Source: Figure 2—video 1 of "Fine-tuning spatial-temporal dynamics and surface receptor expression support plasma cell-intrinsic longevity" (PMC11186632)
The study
The authors fate-label antibody-secreting plasma cells (PCs) in mice with tamoxifen, so that cells still labelled long afterwards count as long-lived plasma cells (LLPCs), and study their behaviour, surface markers and gene expression.

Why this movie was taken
It films both PC populations together in the tibia bone marrow of a living, anaesthetised, unimmunised Blimp1-YFP BEC Rosa26-LSL-TdTomato mouse, 60 days after tamoxifen; the mouse's age group is not stated. All PCs express YFP. Bulk PCs (YFP+, dim TdTomato) are green; LLPCs (YFP+, bright TdTomato) are yellow. Red is non-specific TdTomato expression from the Rosa26 promoter, not PCs. Left panel, "Raw Video": the two-photon 3D time-lapse. Right panel, "Cell Tracking": the same movie processed to show only bulk PCs (green) and LLPCs (yellow), with their tracks as lines. Z-stacks 100–120 µm deep were taken every 3 min; the printed clock runs from 17:29 to 21:34, about 4 h. Scale bar 50 µm.

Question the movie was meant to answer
How do LLPCs and bulk PCs move and where do they sit in the bone marrow, and do the two populations differ?

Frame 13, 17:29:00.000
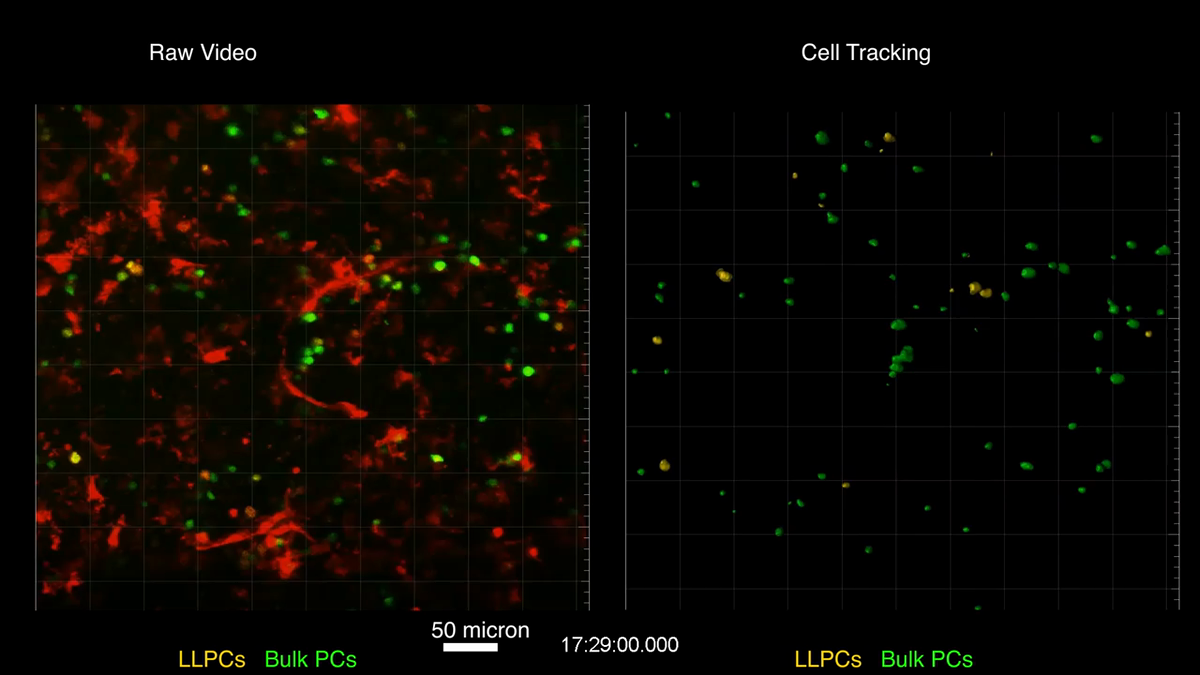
This is living tibial marrow, where plasma cells secrete antibody and depend on their surroundings to survive. Other work shows that stromal CXCL12 draws them in through CXCR4, while integrin adhesion and factors such as APRIL keep them alive. Blimp1, the regulator that drives the secretory programme, reports every plasma cell through YFP. Tamoxifen briefly activated Cre in Blimp1-expressing cells, permanently switching on bright TdTomato, so cells carrying both signals have persisted about 60 days. Bulk cells are probably mostly newer arrivals, along with some older cells that escaped labelling. The movie asks whether persistence goes with a different way of moving or a different location.

At the start, compact, rounded plasma cells are scattered through the marrow, and bulk cells clearly outnumber LLPCs. The populations intermingle, but not evenly: several bulk cells gather inside the curve of a long TdTomato-positive structure, possibly a vessel wall or perivascular stroma, and some LLPCs sit in pairs or beside bulk cells. Such groups could reflect shared niches, local retention or chance. The irregular and elongated TdTomato-only cells are not plasma cells, but they provide landmarks. No tracks have accumulated yet, and a rounded shape alone cannot tell us whether a cell is anchored or merely pausing, so motility remains open.

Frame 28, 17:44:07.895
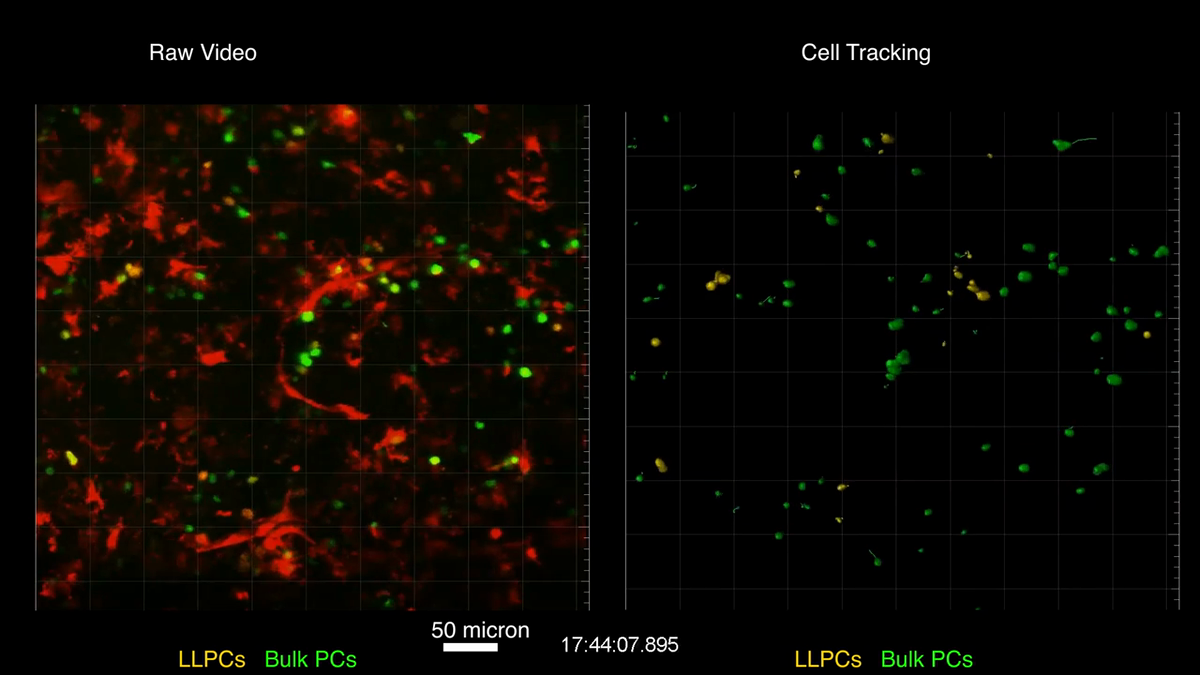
Most plasma cells of both kinds are holding position, while a few are starting to migrate. Over these 15 minutes the clearest mover is a bulk cell near the upper marrow edge of the field. It travels about 30 µm along a nearly straight path, roughly 2 µm/min, and has lost its rounded shape, as expected of a polarised, crawling cell. Its motion probably depends on actin and myosin, perhaps guided by chemokine, though one path cannot identify a cue. Its neighbours barely shift, which argues against tissue drift.

The bulk cells inside the curved TdTomato-positive structure remain grouped, with only small shifts in position, consistent with local retention. One bright LLPC stretches but moves less than a cell diameter, so LLPCs are not inert: the cell may be probing its surroundings while still attached. Additional LLPCs tracked beside the curved structure are probably newly detected rather than recruited, since similar double-positive cells were already there. It is too early to compare the populations.

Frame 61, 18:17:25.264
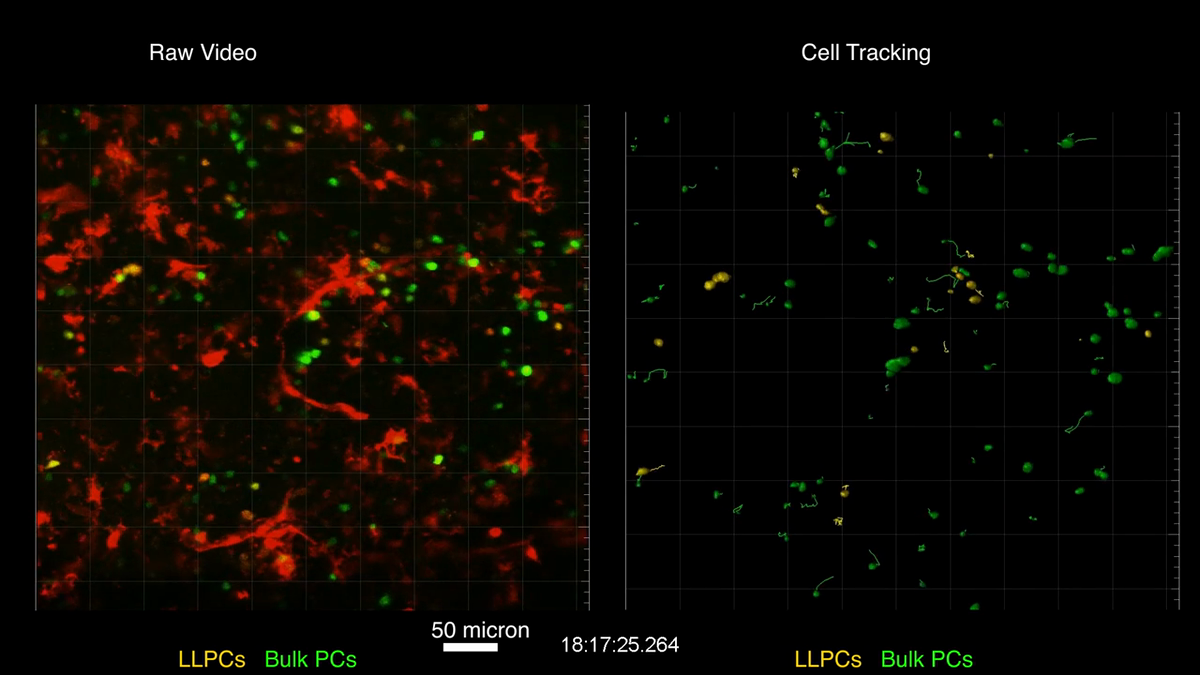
Plasma cells are showing stop-and-go behaviour rather than falling into fixed movers and non-movers. The bulk cell that crawled quickly along the upper marrow edge makes no net progress over these 33 minutes, but it is not idle: it keeps changing shape, doubles back about 15 µm between roughly 17:56 and 18:05, then returns. Other bulk cells have moved off, some leaving curved tracks of about 20–40 µm. The stall therefore looks like repeated loss and renewal of polarity, perhaps with partial integrin adhesion, rather than firm docking, though neither polarity nor adhesion is labelled.

The LLPC that had been stretching in place has swung its long axis round and crept about 17 µm, averaging roughly 0.5 µm/min. Its elongation therefore probably preceded migration rather than being only local probing. By contrast, the LLPC pair farther into the marrow stays put, and LLPCs by the curved structure mostly make short, meandering excursions.

The bulk group inside the curve still holds, strengthening the case for retention. A double-positive cell that has lain against this group since the start is now tracked as an LLPC, so both kinds share the spot. Both populations include movers; LLPCs so far seem more confined, from few cells.

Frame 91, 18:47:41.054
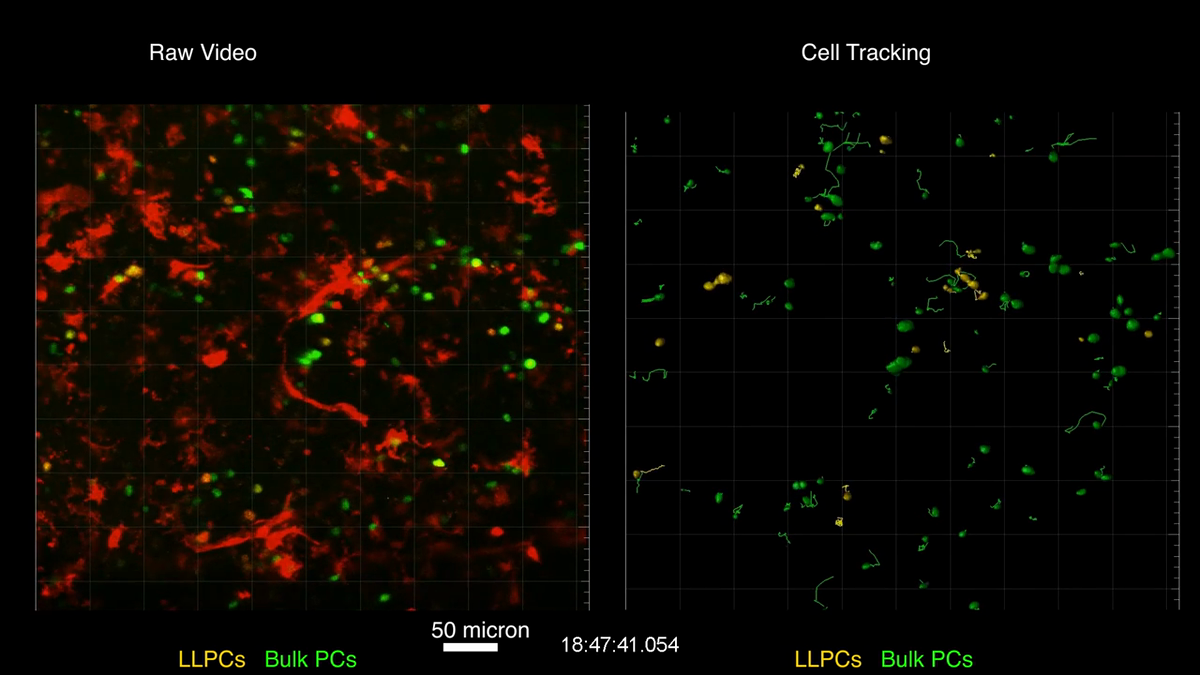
Migration in the marrow remains a matter of short bouts by a minority of cells. In the upper marrow, a bulk cell travels roughly 40 µm toward a small group containing another bulk cell and an LLPC. It covers most of that distance in the first 15 minutes, stretches on the way, then slows beside them. It may have met a more adhesive or chemokine-rich site, but a chance stop is equally possible, and closeness in projection does not prove contact.

The stalled bulk cell at the upper edge has turned and moved another 15–20 µm, so its lack of progress was reversible. Another bulk cell farther toward the lower marrow curls back on itself, which looks more like searching than steady pursuit of one cue.

The LLPC that had been creeping now nearly stalls, so LLPCs pause too. The LLPC pair and the bulk group inside the curve hold, while LLPCs beside the TdTomato-positive structure retrace small areas, strengthening the impression of confinement.

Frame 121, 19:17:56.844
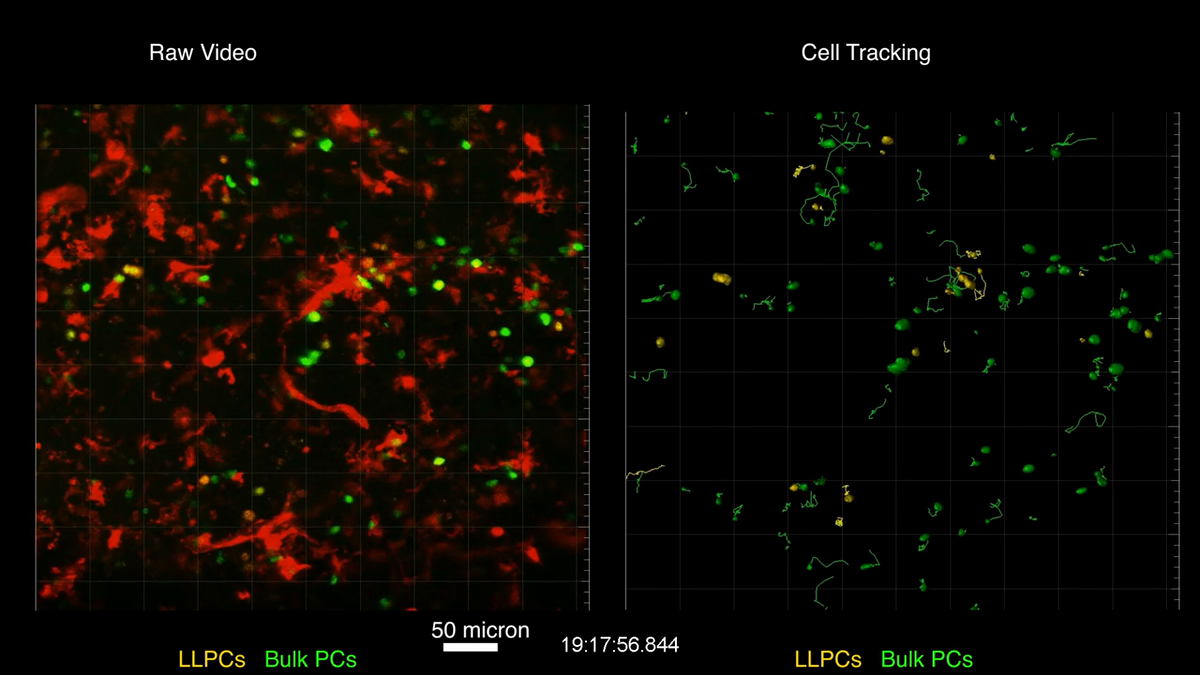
Two bulk cells in the upper marrow treat their meeting place as a stopover. They lie together beside the LLPC from about 18:50 to 19:08, changing shape, then separate. Meanwhile a third, dimmer bulk cell creeps round the other side of that LLPC at roughly 1 µm/min. The ring of tracks, about 30 µm across, is therefore drawn by several cells rather than by one cell circling, while the LLPC barely moves. The earlier slowing was not durable docking. Weak adhesion, a shared chemokine source or an unlabelled obstacle could produce these curved paths; overlap in projection leaves contact uncertain.

LLPCs are not uniformly confined. One near the field's side edge crept outward and is no longer visible, probably having left the field, after a fairly direct path of about 35 µm. Another leaves its small area beside the TdTomato-positive structure and covers about 23 µm in 30 minutes, crossing the structure in projection, so an LLPC that looked settled can set off again. Its neighbours and the LLPC pair hold.

The bulk cells inside the curve also stay put, so retention is shared by both populations. Any difference probably lies in how often or how far cells migrate, rather than in the ability to move.

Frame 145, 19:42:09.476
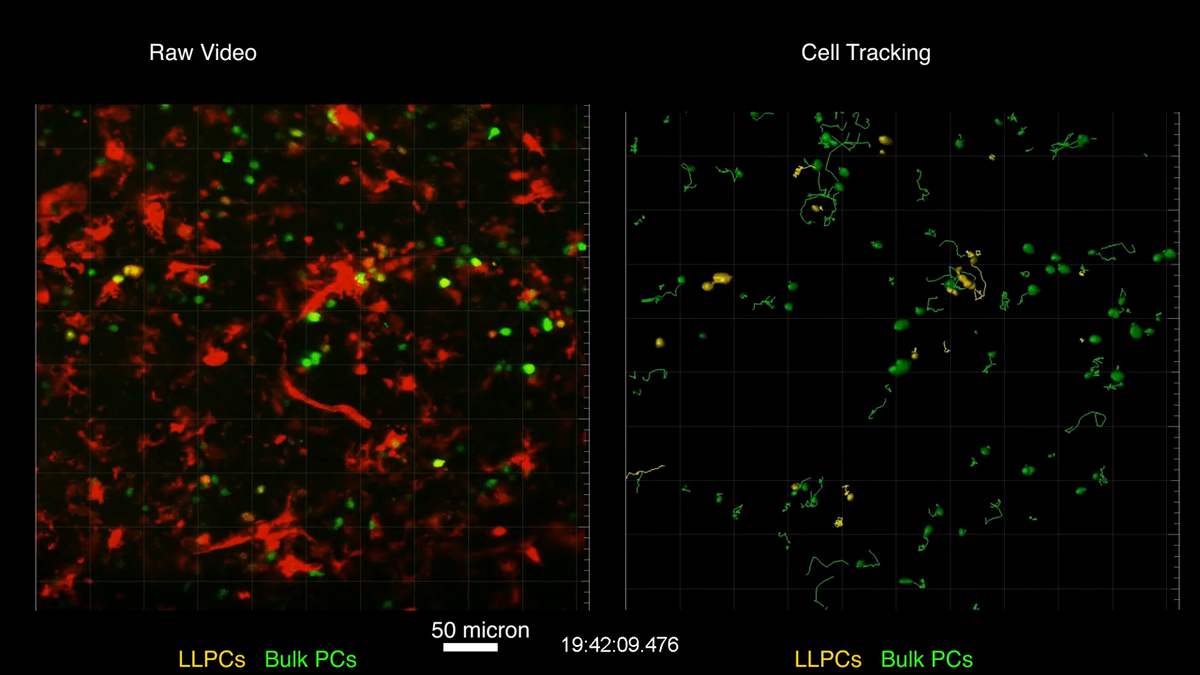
Bulk plasma cells keep migrating in short, reversible excursions. The bulk cell farthest along the upper marrow edge turns back and follows much of its earlier path for about 25 µm, mainly late in these 24 minutes. Such backtracking suits local searching or crawling confined by stroma better than pursuit of one steady chemokine gradient. Another bulk cell creeps about 25 µm at roughly 1 µm/min, then elongates along a TdTomato-positive body. Its mixed signal there probably reflects overlap, not a newly labelled LLPC.

One bulk cell leaves the ringed LLPC, which stays put, and crawls to a second, smaller LLPC, overlapping it from about 19:27 to 19:39 before drawing off. A TdTomato-positive body remains there with almost no YFP. A TdTomato-only cell may have replaced the LLPC, or the LLPC lost its YFP signal; the movie cannot say.

The LLPC that crossed the TdTomato-positive structure goes about 15 µm farther, joins other LLPCs on that side and slows, so its move is a relocation between LLPC sites. The LLPC pair holds, as does the bulk group inside the curve, while small TdTomato-only cells come and go around them. The marrow therefore remains permissive for movement, which favours selective retention, probably adhesive, over a general arrest.

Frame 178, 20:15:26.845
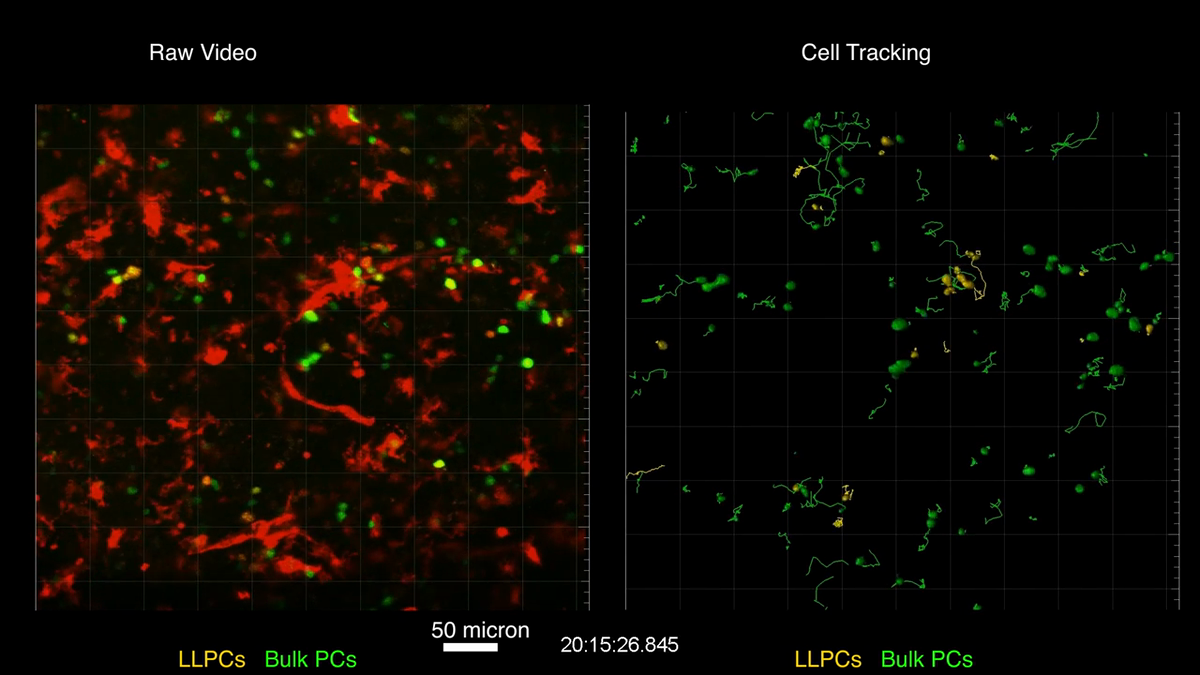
Bulk plasma cells keep exploring the marrow while most LLPCs stay within small areas. The bulk cell backtracking along the upper marrow edge speeds up to roughly 2 µm/min and is out of the field by about 20:06. The bulk cell that had visited the second LLPC stretches and bends over about 25 minutes and comes close to the field's edge, 35–40 µm away. Its repeated shape changes fit actin-driven crawling through tight spaces. Neighbouring bulk cells shift less, so any shared chemokine cue is not producing a uniform response.

The bulk cell stretched along the large TdTomato-positive body reaches its top by 19:54; a similar YFP-positive cell curves along the opposite flank by 20:15. This is probably one cell sliding around the body, though it is briefly out of view. A bright bulk cell also appears at the side edge and is soon gone.

The LLPC pair remains in place, and a small double-positive body between the two, perhaps a small cell or a protrusion, shifts from one to the other. Tracking now labels the pair as bulk, probably a segmentation error as a bulk cell comes to lie beside it, since recombination is permanent. The bulk group inside the curve changes shape yet still holds, probably by adhesion.

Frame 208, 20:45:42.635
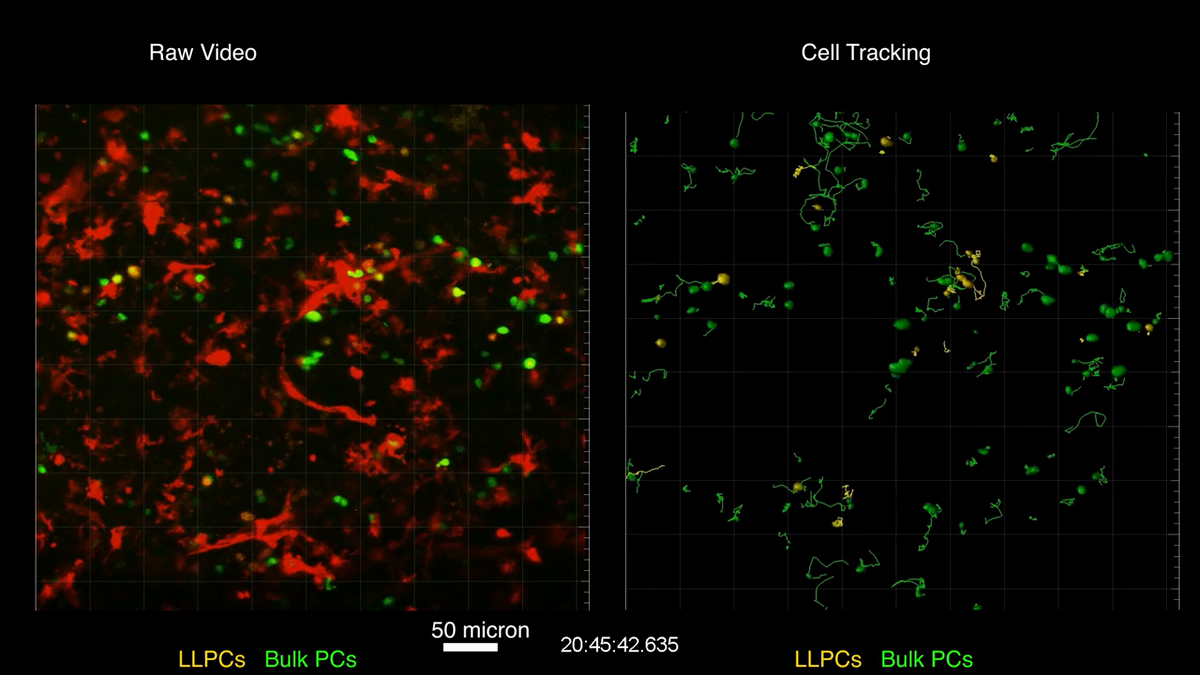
Exploration and retention continue together. The bright YFP-positive cell curved along the TdTomato-positive body lets go of it by about 20:27, and away from the overlap it reads as a bulk cell. It moves some 40 µm inward within about 9 minutes, the fastest run so far at roughly 4 µm/min, then by 20:46 has come about half of the way back at around 3 µm/min, changing shape throughout. After at least 12 minutes against that body, this suggests a release from contact followed by quick repolarisation and local search, rather than climbing one steady chemokine gradient.

In the LLPC pair the small double-positive body between the cells is no longer visible after about 20:20, leaving a gap. It may have retracted into a neighbour or moved in depth. The two cells' centres barely shift, so their retention probably depends on surrounding stroma more than on adhesion to each other. The bulk cell beside them has edged away; tracking restores only the brighter cell to LLPC, so the other lies close to the class boundary.

At the TdTomato-positive structure, a YFP-positive cell swings its long axis round without travelling far, so it is active but held. The bulk group inside the curve also stays. A bulk cell now sits at the side edge where an LLPC left; its weak TdTomato argues against that LLPC returning.

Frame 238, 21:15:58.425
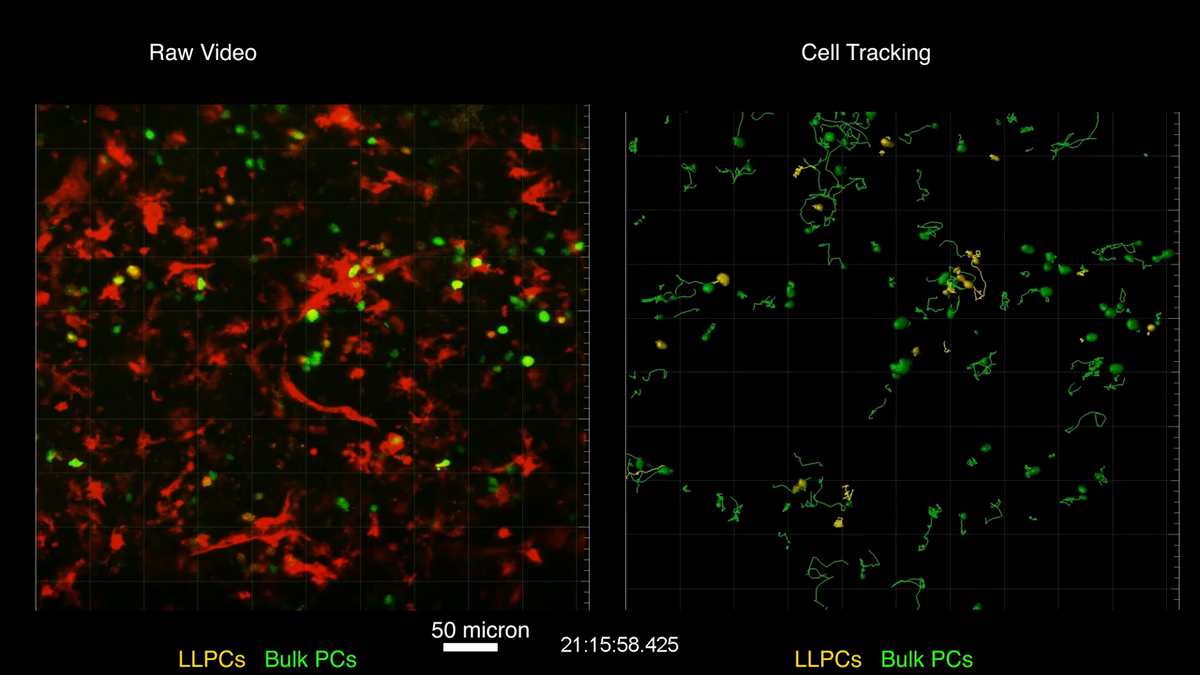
Bulk plasma cells remain the clearest explorers, while most LLPCs stay where they were. At the side edge where an LLPC left, a stretched bulk cell crawls inward about 30 µm in 30 minutes, roughly 1 µm/min, with another YFP-positive cell behind it, close to the edge. Its path largely overlaps the departed LLPC's track in reverse, so both populations may use the same permissive passage, although overlap in projection could be chance.

The bulk cell that had reversed near the upper edge heads inward again, moving about 30 µm in 15 minutes, roughly 2 µm/min, then fades from view. It probably left for another depth, and this second turn supports local searching by a cell that repolarises readily.

The LLPC pair and the LLPC within the ring of tracks hold, as does the bulk group inside the curve, with small shape changes. At the TdTomato-positive structure, the YFP-positive cell bends, turns and shuttles about one cell length (10–15 µm) out and back, consistent with retention of an active cell rather than arrest of its cytoskeleton.

